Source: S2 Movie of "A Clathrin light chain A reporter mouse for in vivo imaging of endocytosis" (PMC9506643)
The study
The authors made a knock-in mouse with eGFP fused to clathrin light chain a (Clta), a part of the clathrin coat used in endocytosis, and tested whether it can be used to follow endocytosis in living animals.

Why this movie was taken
It is the wild-type control, a littermate without eGFP; S3 Movie shows the reporter. The kidney of a 12-week-old anaesthetised mouse was filmed by two-photon microscopy through an abdominal window, in a field chosen for S1 proximal tubules. Red is Alexa594-labelled bovine serum albumin, injected into a tail vein after baseline imaging. The green channel (500–550 nm) would detect eGFP; here it can only show autofluorescence. The paper describes autofluorescent lysosomes as yellow, in the apical (lumen-facing) region of tubule cells at baseline. Single view; the boxed area is enlarged at lower left. Clock in min:s, 00:01 to 15:42; about 1 frame per s for the first 90 s, then one every 47 s. The exact injection time on the clock and the scale bar length are not given for the movie.

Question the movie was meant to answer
Where does the labelled albumin appear in a wild-type kidney after injection, and how does its distribution change over time?

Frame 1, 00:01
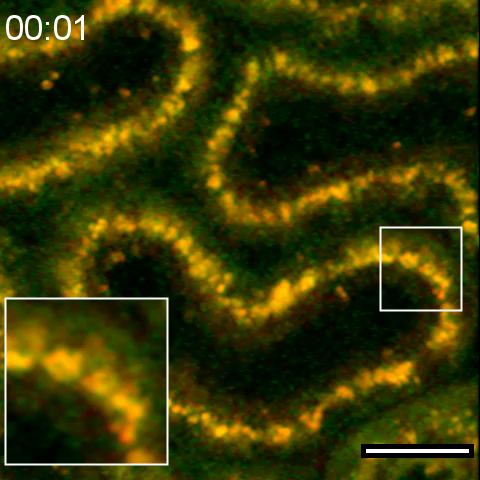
These are proximal tubules, probably S1, the segment that receives filtrate straight from the glomerulus. Plasma runs in the peritubular capillaries on the basal side of the epithelium, and filtrate runs in the lumen. The glomerular barrier holds back most albumin, but some passes. From other work, megalin and cubilin on the brush border bind this albumin, clathrin-coated pits take it in at the base of the microvilli, and endosomes deliver it largely to lysosomes. The injection will test that route: labelled albumin should reach the capillaries first, then the apical cytoplasm. This mouse makes no eGFP-clathrin, so the green channel carries only autofluorescence.

The tubules now look to be at baseline. Autofluorescent lysosomes pack into a granular apical band around each dark, open lumen, and dimmer cytoplasm, probably with mitochondrial autofluorescence, lies on the basal side. Neither the lumens nor the spaces between tubules carry a clear albumin signal, so the red light already in the band is best read as lysosomal autofluorescence, which later uptake must exceed. A few small spots sit luminal to the band; their identity is unclear. One tubule at the field's edge has brighter, more diffuse cytoplasm and no comparable dense band, so it may be a different segment.

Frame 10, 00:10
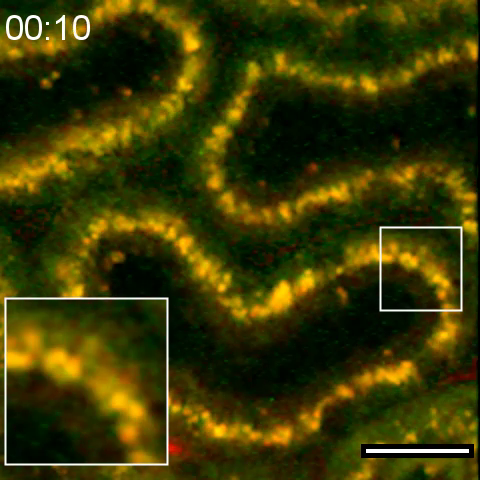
Labelled albumin has just reached the peritubular capillaries, carried there by blood flow from the tail vein. Up to 00:09 the tissue stays essentially at baseline; a few faint specks in the darkest gap from about 00:06 are too weak to separate from noise. At 00:10 clear new albumin signal appears on the basal side of the epithelium at two sites: a bright spot beneath one tubule and a thin streak between that tubule and its brighter neighbour. Several other gaps between tubules show only a faint, marginal speckle. An onset within about a second, at separate sites, fits the front of the bolus entering vessels; leakage through the interstitium would probably spread more slowly. The unequal brightness suggests that capillary branches receive the front at slightly different times, though the depth of each vessel in the optical section could contribute.

The tubule cells show no response yet. The lumens remain dark and the apical lysosomal band keeps its baseline pattern, so neither filtered albumin nor its uptake is detectable. This also gives the clock reference that was missing: arrival in this field at about 00:10.

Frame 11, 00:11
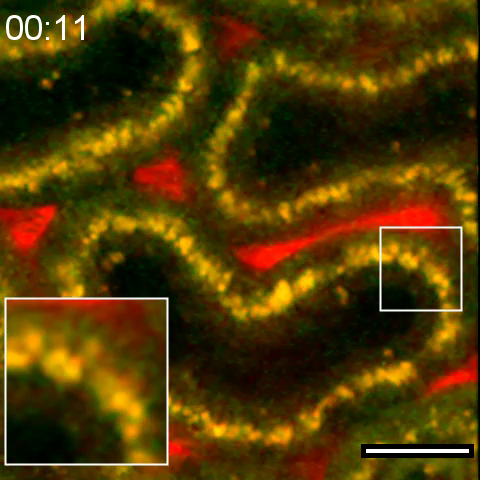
Plasma carrying labelled albumin now fills the peritubular capillaries, as the main part of the bolus follows its front. Within about a second, the faint speckle between tubules has become bright, sharply bounded profiles: a long vessel squeezed between two tubules, and wedge-shaped ones where several tubules meet. They lie where the speckle was, which supports the earlier vascular reading, and their clean borders suggest that most of the albumin is still inside the vessels. Dark streaks in one wedge are probably red blood cells, which exclude the label, passing during the scan. The vessel near the top is dimmer, so it may be filling later or lie partly out of focus.

The apical lysosomal band keeps its baseline pattern, so uptake is not yet detectable. A faint haze now lies over the basal cytoplasm and over the lumens of the winding and upper-right tubules, which border filled vessels, while the upper-left lumen remains at baseline. Out-of-focus light from the filled vessels is the likeliest source; early filtered albumin in those two lumens is possible but unproven.

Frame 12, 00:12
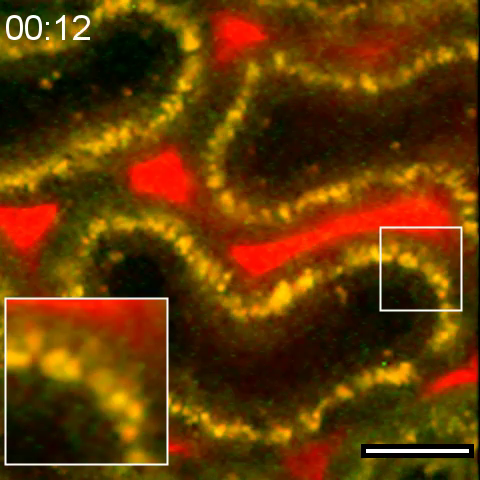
The bolus is still building up in the peritubular capillaries, so labelled albumin now fills almost every vessel in the field. The vessel near the top, dim a second ago, has caught up, which favours later filling over poor focus as the cause of its dimness. The long vessel between two tubules looks wider. Label may have reached the fast central stream before the plasma near the walls, but near-saturated signal also broadens a profile, so dilation need not be invoked. The dark streaks in the wedge have gone, probably because red cells are now hidden by that brightness.

Basal cytoplasm beside the vessels has gained a stronger haze. Light spreading from the brighter plasma explains it best, although some albumin crossing the fenestrated capillary wall cannot be excluded. Two lumens are slightly redder while others stay dark; this could be the first filtrate or the same stray light. The apical lysosomal band is unchanged, so uptake is still undetected.

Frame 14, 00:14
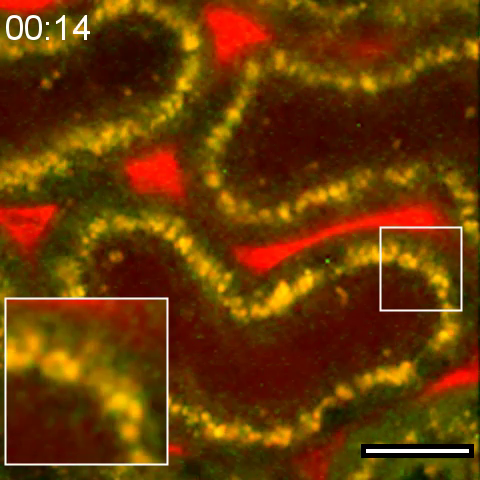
Filtered albumin label has now entered the tubule lumens. In the lower winding tubule, a diffuse albumin signal spreads through the lumen at 00:13 and strengthens by 00:14; the large upper-right lumen follows, while the upper-left lumen, still blank at 00:12, gains only a little at 00:13 and clearly by 00:14. These delays probably reflect different path lengths or flow rates from each glomerulus. Meanwhile, haze over the basal cytoplasm falls by about a third, so stray capillary light cannot explain the rising lumens, and the last note's alternative of first filtrate now looks right. The fall also argues that part of the basal haze was stray light; what remains could be light from the still-bright vessels or some albumin that has crossed the capillary wall. Some of the luminal label could be small fragments or free dye, which filter more easily.

The long capillary looks narrower and dark streaks return in one wedge, probably as the bolus peak passes. A vessel at the top edge becomes bright only now, through later filling or a slight focal shift. The apical lysosomal band shows no clear gain: label has reached the brush-border side, but uptake remains undetected.

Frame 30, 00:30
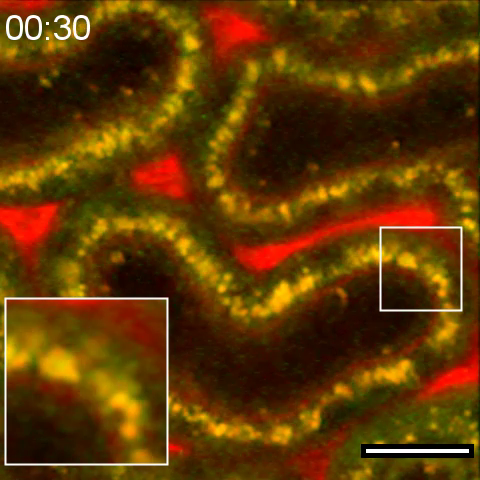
Filtrate flow is carrying the first pulse of label through the tubule lumens, and the brush border then begins to collect albumin. The lumens dim from their 00:14-00:15 peak within about three seconds, but they do not return to baseline: they level off at about half of the displayed peak. That residue could be a low level of albumin still being filtered, or stray light from the vessels. At 00:17 no distinct rim is visible; between then and 00:30, while the lumens change little, a dim rim builds up just luminal to the lysosomal band, clearest in the winding and upper-right tubules. That is where megalin and cubilin would bind albumin, so the rim probably marks receptor-bound albumin and perhaps the first apical pits and vesicles, which this resolution cannot separate. Fluid left between microvilli should fade rather than brighten. In rats, labelled albumin likewise appears first at the brush border and then as a subapical band within about 100 seconds (PMC9255719).

The brief peak probably follows the plasma bolus, since vessel signal also drops from its ceiling, and some free dye may contribute. The capillaries stay bright, so plasma still supplies albumin. The lysosomal band has gained no label: delivery to lysosomes is not yet detectable.

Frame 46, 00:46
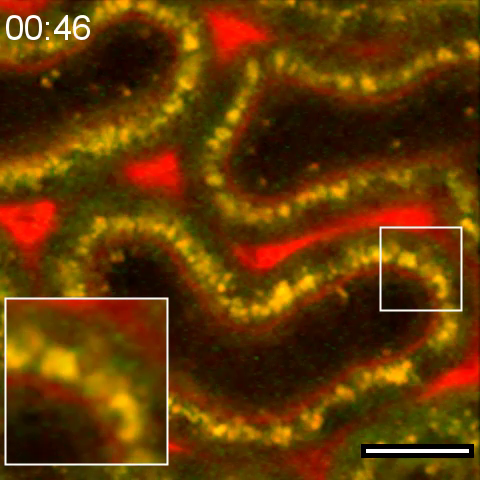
The proximal tubule cells keep accumulating labelled albumin at their apical surface. The rim luminal to the lysosomal band brightens gradually and becomes a thinner, more continuous line, now also along parts of the upper-left tubule, where it was faint at 00:30. The lumens stay at their low, steady level, so leftover fluid draining from between microvilli does not explain the rim: it should fade. Because the capillaries remain bright, a trickle of newly filtered albumin is probably being captured by megalin and cubilin; part of the weak luminal signal that persists may be this supply. Bound albumin gathering into pits and vesicles at the microvillar bases could also sharpen the line; both may be happening.

The lysosomal band still shows no convincing gain of label, so about half a minute after filtration began, label is mostly at or just beneath the apical membrane. The small luminal spots hold their positions despite the flow that carried the pulse away, so they are probably anchored to the epithelium.

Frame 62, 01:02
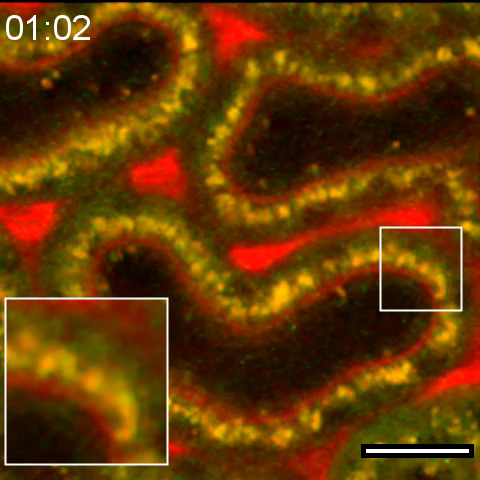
The proximal tubule cells keep loading labelled albumin into the same apical zone, now about 50 seconds after filtrate first reached the lumens. The rim luminal to the lysosomal band gains further and is easier to trace around the upper-right tubule and the left bend of the winding one, while the lumens keep their low, steady level. The gain is gradual until 00:59; the crisper line at 01:02 comes with a small tissue shift that also changes the lysosome pattern and the long capillary's outline, so that last step should not be read as a burst of uptake.

The rim has not visibly moved toward the cell interior. Clathrin-coated pits are probably already internalising albumin, but new vesicles and early endosomes would lie too close to the membrane to tell apart from surface-bound label. A few lysosomal granules in the boxed region look richer in the albumin channel at 01:02 only, but with the shift this is not convincing delivery. The capillaries remain bright, so the supply for further filtration persists.

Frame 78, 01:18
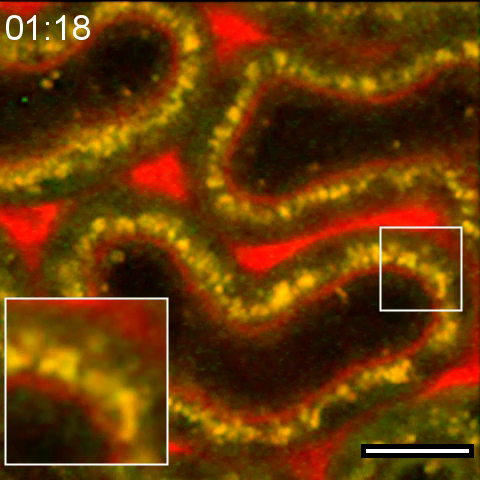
The proximal tubule cells go on adding labelled albumin to the same narrow apical zone. The rim stays continuous around the upper-right and winding tubules and brightens slowly in all three main tubules, at about the pace of the previous 16 seconds; the gain is small but exceeds the frame-to-frame variation. The lumens hold their low, steady level, so the rise still fits receptor-bound albumin plus newly formed apical vesicles, with capture and internalisation probably continuing within a layer too thin to resolve here.

The lysosomal granules remain separate from this rim and gain no lasting label. The change seen in the boxed granules at 01:02 has gone a second later, so it reflected the tissue shift, not albumin delivery. About a minute after filtrate arrived, most retained label therefore appears not to have reached the lysosomes. That delay is expected: in mouse S1 cells, filtered lactoglobulin passes through early endosomes and large apical vacuoles first, and its degradation becomes detectable only after about ten minutes (PMC9522658). The capillaries remain bright, so the plasma can still supply albumin for filtration.

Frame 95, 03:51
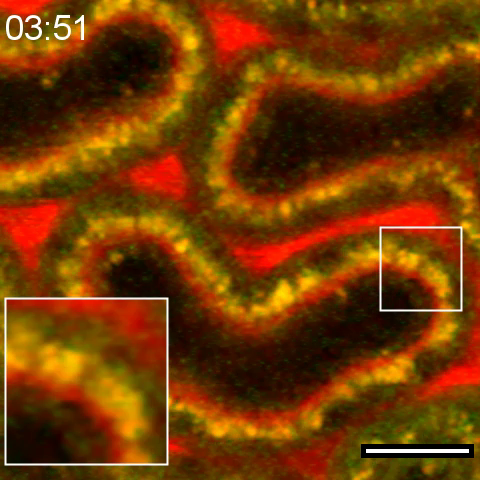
The proximal tubule cells now appear to be moving labelled albumin inward from the apical surface. Until 01:29 the rim brightens only a little more; by 02:17 it is slightly stronger, and by 03:51 it is clearly brighter around all three main tubules and its centre lies closer to the lysosomal band. Its inner edge has advanced while its luminal edge has hardly moved, so rim and band, which had been more separate in the boxed region, now abut and mix at the border. With plasma still labelled, continued capture of dilute filtered albumin by megalin and cubilin probably feeds this gain, while clathrin-coated vesicles deliver it to apical endosomes. Growth on the inner side fits a filling endosomal pool better than surface binding alone.

The mixed signal at the border could mark endosomes beside lysosomes, or first delivery into them. The granules also look softer, so slight motion or defocus may mix the two signals; most deeper granules keep their baseline signal, and delivery is unproven. The capillaries stay bright and the lumens keep their low, steady level.

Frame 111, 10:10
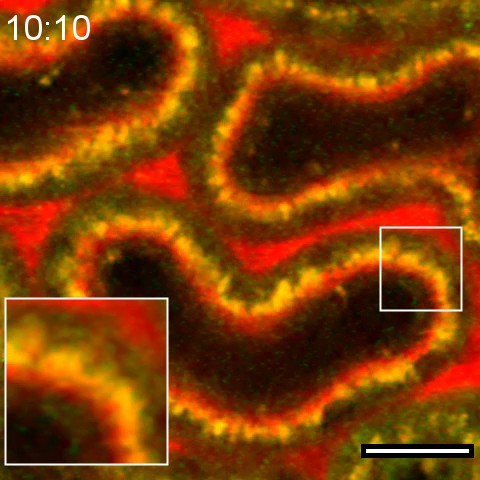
The proximal tubule cells are now moving labelled albumin deeper, into the zone that holds their lysosomes. Label spreads inward gradually over these six minutes: at 04:39 and 05:26 a distinct albumin rim still borders a lysosomal band near its baseline signal, but from about 07:00 label mixes into the luminal half of the band, and by 10:10 rim and granules run together around all three main tubules. The centre of the added label now lies about a third closer to the lysosome line than at 01:30. Because the granules are at least as crisp as at 03:51, defocus explains this mixing less well. Apical endosomes maturing and fusing with lysosomes would produce such a gradient. However, mouse S1 cells carry large apical vacuoles in the same layer as lysosomes, and filtered protein enters them first (PMC9522658), so filling of vacuoles between the lysosomes could look the same.

The outermost granules hold less label, so loading is incomplete. A rim persists beside bright capillaries, suggesting continued filtration and capture. The basal cytoplasm shows only a slight diffuse gain, which light from the brighter apical band could produce, so transcytosis is not demonstrated. Without eGFP, this overlap reflects albumin plus autofluorescence, which the reporter movie must be judged against.

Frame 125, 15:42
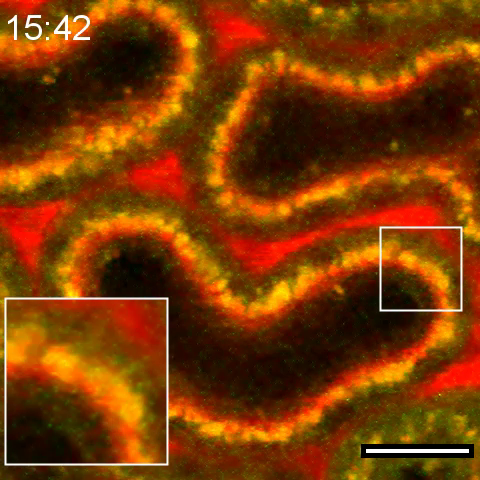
The proximal tubule cells are still shifting labelled albumin from the apical surface into the lysosomal zone, apparently more slowly than before. Between 10:10 and 15:42 the granules gain further albumin signal, including many outer ones, and in the boxed region the band becomes more even; over the same time the luminal rim loses signal. The added label now sits about half as far from the lysosome line as at 01:30. Endosomes or apical vacuoles passing albumin to lysosomes, with less new albumin entering at the surface, would explain both. Lysosomes probably begin degrading albumin too, but the dye can outlast the protein, so this signal cannot show it. Brief motion around 12:32 blurs the pattern, and about a third of the bright granule area is at the display ceiling, so the apparent slowing is partly uncertain.

The capillaries remain strongly labelled, so most of the tracer still seems to circulate; a slight final dimming could be focus. The lumens keep their low level, and basal cytoplasm shows a weak diffuse rise but no distinct labelled vesicles. Most retained albumin thus stays apical about 15 minutes after arrival. Overlap of the two channels here arises without eGFP, so in the reporter movie such overlap alone would not demonstrate clathrin.

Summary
Proximal tubule cells recover proteins that pass the glomerular filter; from other work, megalin, cubilin and clathrin-coated pits carry out albumin capture. At baseline (00:01–00:09), autofluorescent lysosomes formed an apical band around open lumens. Labelled albumin entered the peritubular capillaries at 00:10 and filled nearly all of them by 00:12. Filtered label clearly entered the lumens at 00:13–00:14, peaked by 00:15, and fell within about three seconds to roughly half of the displayed peak, a low level that then persisted. A thin apical rim built up after this pulse, distinct by 00:30 and still brightening at 01:30, while the lysosomal band stayed separate and unchanged. Continuing plasma supply probably fed slow filtration and capture.

By 03:51 the rim was brighter and had extended inward. From about 07:00 label mixed into the luminal side of the lysosomal band, and by 15:42 the two largely merged as the luminal rim weakened. Endosomes and apical vacuoles maturing and passing albumin to lysosomes would explain this slow inward spread. Capillaries remained labelled, and no distinct labelled vesicles appeared basally.

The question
The movie answers the question partly. The sequence of places is clear: capillaries (00:10–00:12), lumens (00:13–00:15), apical rim (about 00:20–01:30), then a deeper apical zone overlapping the lysosomal band (03:51–15:42). Two measures support the inward move. The centre of the added label came about half as close again to the lysosome line between 01:30 and 15:42, that is, its distance roughly halved. In the granules, the ratio of albumin-channel to autofluorescence-channel signal stayed at 1.3–1.4 until 01:30, then rose to 1.45 (03:51), 1.57 (10:10) and 1.69 (15:42).

Lysosomal delivery is probable, not proven. Endosomes between lysosomes could look the same, and so could large apical vacuoles, which share the lysosome layer in mouse S1 cells and receive filtered protein first (PMC9522658). Surface binding and early internalisation cannot be separated, and clathrin's role is untested here because these cells carry no eGFP.

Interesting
1. The luminal pulse was brief, but the lumens never returned to baseline; the reporter mouse (S3 Movie) shows the same pulse and residue. The vessels were at the display ceiling at 00:12 and dropped below it soon after, so the pulse may simply follow the plasma bolus, with free dye or small fragments possibly adding to it. The residue may be filtered albumin or stray light; this movie cannot tell. Injecting gel-purified albumin, free dye and an unreabsorbed dextran separately would distinguish these.

2. The edge tubule with diffuse autofluorescence formed no evident rim, even at 15:42, despite labelled capillaries nearby. It may be a later segment with less receptor-mediated uptake, although its lumen is barely in view. Megalin alone may not settle this, because its distribution is reported to be similar along the proximal tubule while cubilin and Dab2 fall after S1 (PMC9255719). I am moderately confident that its uptake is lower. Registering the field to segment-marker, cubilin and Dab2 staining would test this.

3. Several luminal spots kept their positions through the filtrate pulse, and some remain at 15:42 without obvious albumin gain. They may be autofluorescent material attached to the brush border, or apical organelles. Anchoring is likely; identity is a guess. A z-stack with a brush-border label, followed by electron microscopy, could resolve it.

